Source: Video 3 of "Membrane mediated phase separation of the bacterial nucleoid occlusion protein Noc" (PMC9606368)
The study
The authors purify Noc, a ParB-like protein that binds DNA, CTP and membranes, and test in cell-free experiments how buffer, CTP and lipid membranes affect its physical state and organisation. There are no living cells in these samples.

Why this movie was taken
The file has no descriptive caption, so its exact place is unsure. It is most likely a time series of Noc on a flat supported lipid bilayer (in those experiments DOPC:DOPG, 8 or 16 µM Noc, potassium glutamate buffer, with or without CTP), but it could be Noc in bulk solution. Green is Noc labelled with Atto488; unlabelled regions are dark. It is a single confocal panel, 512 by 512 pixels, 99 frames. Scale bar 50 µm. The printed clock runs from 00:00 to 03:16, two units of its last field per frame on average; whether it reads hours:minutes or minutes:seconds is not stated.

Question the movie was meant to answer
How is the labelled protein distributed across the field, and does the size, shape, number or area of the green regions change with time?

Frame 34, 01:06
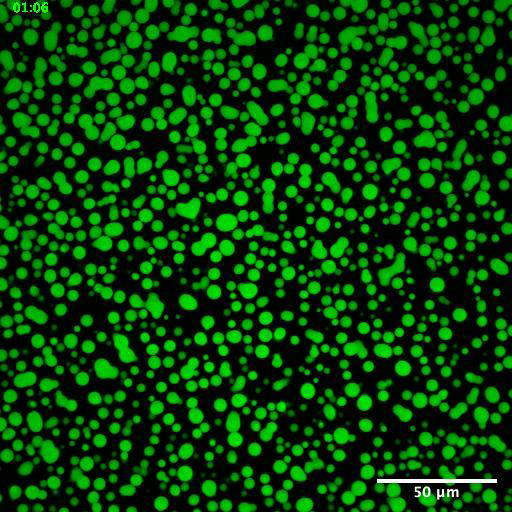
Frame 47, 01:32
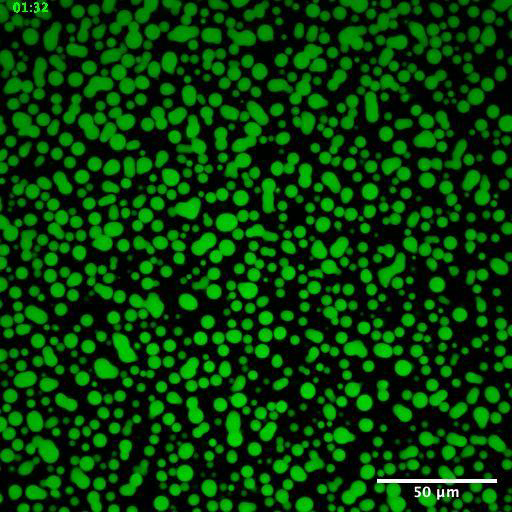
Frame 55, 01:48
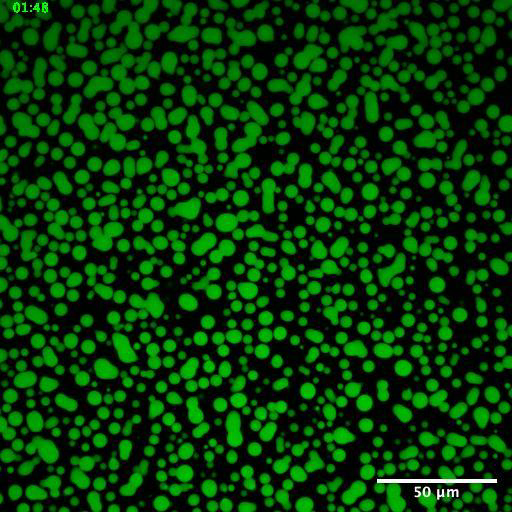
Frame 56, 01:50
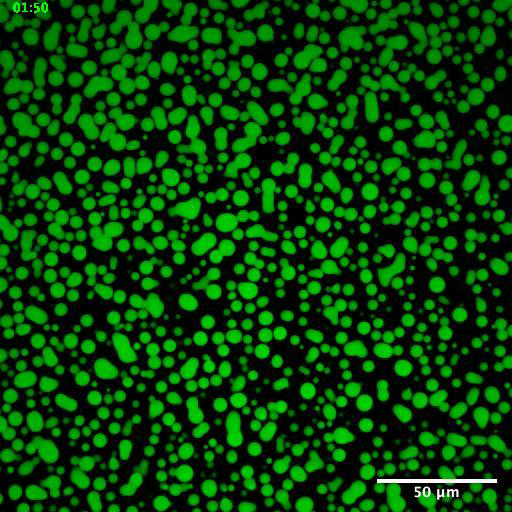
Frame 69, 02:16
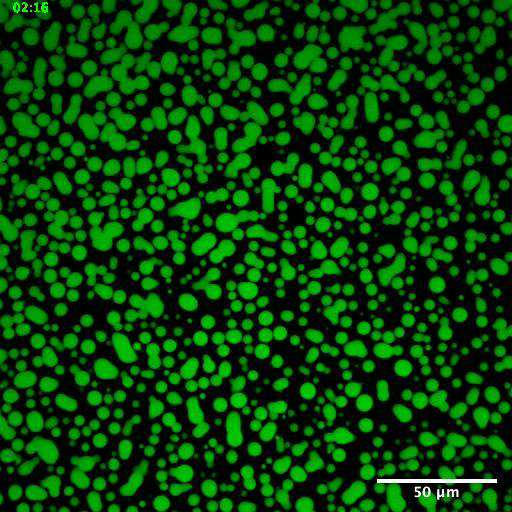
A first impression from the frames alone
Fusion fills the waist while the ends of the body stay put, so length is nearly conserved and the footprint seems to grow. Seen: the lower-centre pair closes its gap by about 01:32 and loses its waist by about 02:16, but the finished capsule stays about as long as the two original bodies end to end through 03:16. The upper-right rod also lost its lobes with little shortening. Established: a free liquid drop fills its neck by pulling in its ends, and two equal caps fusing at a fixed contact angle should end with about 0.8 of their summed footprint. Inference: protein filling the waist is probably drawn from the height of the body, or added from outside, while the outer contact line is held. This would be fusion of surface-anchored, flattening liquid. Uniformly high viscosity alone should slow the neck and the ends together, although necks are always relaxed faster because they are more curved.

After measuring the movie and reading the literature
Merging Noc droplets fill gaps without visibly shortening
When neighbouring droplets of the protein Noc merge, the pinched waist fills while the joined body stays almost as long as before (62 of 84 mergers within 5%), partly because all droplets are widening and probably also because the outer ends pull in less than those of a free drop.

What could not be tested comes first. There is no z-stack, no non-binding surface and no stated lipid or CTP condition, so a held contact line and a loss of height remain inference.

What is seen is clear. Noc droplets sit almost still, touch, and fill the waist between them while the merged body keeps its length. The lower-centre pair doubled its waist (7.4 to 15.2 px) from frame 34 to 99 while length went from 35.1 to 34.2 px (images). Of 84 merging pairs, 62 stayed within 5% of their starting length after 30 frames, and the waist grew by a median 4.1 px. Drift is at most 0.2 px and three thresholds agree.

Much of this is simple widening. Seventy non-merging droplets widened from 12.0 to 13.5 px between frames 34 and 97, and merged footprints are only 1.02-1.03 times those of similarly grown parents. So a growing footprint does not require protein drawn from height. Relative to that control, 61 of 84 mergers did shorten.

Whether the ends also resist depends on the correction. A ruler calibrated on blurred synthetic drops predicts, for 21 well-filled mergers, a length of 0.930; after control growth is removed I find 0.954, above prediction in 15 of 21 and not significant (p=0.19). But merging lobes widened less than controls in 62 of 84, so that correction probably subtracts too much. Using each body's own lobe widening, length is 0.975 against 0.911, and 21 of 21 lie above. Uncertainty in the starting gap can be as large as the effect. I judge extra resistance more likely than not, but unproven.

The ends are not locked: seven elongated bodies kept rounding slowly (aspect 1.67 to 1.51), and two early pairs visibly shortened. An early-versus-late contrast did not survive the larger sample. Movie 2 looks similar, but could not be measured, and one of its two tracked elongated bodies became rounder.

The paper states that fused droplets relax to spheres and plots coverage. All four main figures were viewed; non-round bodies appear but the geometry is not reported. Supp. Fig. 2 could be read only as a legend. Coalescence altered by a wetting surface is well known (PMC10673007), as are aspherical ageing condensates in simulation (PMC8924231). What remains is a length-against-waist measurement in one movie of protein condensates: a new case of a known kind, with the lesson that widening must be subtracted before pinning is claimed.

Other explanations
1. Strictly held contact line with protein drawn from height (reader's reading). For: 21/21 under own-lobe correction; controls move only 0.5 px. Against: capsules still round slowly, some pairs shorten, no height data. About 0.15 in the strict form.
2. Widening plus free slow coalescence. For: with control correction no significant shortfall in well-filled (p=0.19) or intermediate (p=0.62) mergers. Against: lobes widen less than controls in 62/84. About 0.30.
3. Ageing or viscosity. For: later contacts have less filled waists at 30 frames (rho -0.40, p=0.0002). Against: smaller late widening also explains this; contact frame does not predict excess length (rho 0.04, p=0.72). It slows neck and ends together unless spatially uneven. Possible contributor, about 0.3 (overlaps the others).
4. Focal shift, blur, bleaching, saturation. For: a slow change of section through domes could mimic widening; display is saturated. Against: same at three thresholds, drift at most 0.2 px. About 0.15.
5. Optical overlap without fusion: waist reaches 15.2 px against ends of 15.4-16. Under 0.05 for filled cases.

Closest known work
Nearest: PMC10673007 (opened), review of drop coalescence on solid surfaces. Same: on wetting surfaces the substrate, contact angle and pinning alter merging. Differs: simple liquids; what is left as new is the length-against-waist measurement for protein condensates, with widening removed.
PMC8924231 (opened): simulated condensates age before fusion completes and stay aspherical; no surface.
PMC11036382 (opened): condensates on supported bilayers settle, grow and fuse; elongation follows grooves; no such test.
PMC13082584 (opened): strongly wetting condensates elongate on grooved membranes.
PMC10203268 (opened): condensate wetting of vesicles.
PMC8613291 (opened): neck growth in simulated nucleoli.
PMC8514506 (abstract only): viscoelastic control of fusion.

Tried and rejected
The 0.8 footprint test is not decisive: it needs full rounding, and the 26 products measured had final aspect 1.39-2.32. First search included spurious splits and no contacts before frame 16; replaced by filtered sets and forward search. Uncalibrated comparison with the free-drop curve (13/17 above, p=0.045; 84 events p=0.0001) was superseded because blur inflates small waists; calibrated in a check. An early-versus-late contrast in 17 pairs vanished in 84. Calibration uses equal 2D discs with one blur; real pairs are unequal and 3D, and a baseline gap of 1.5 px instead of 0.5 would change starting length by 4.5%, as large as the effect. Rod footprint at frames 43-52 and 99 joined a neighbour and was ignored.

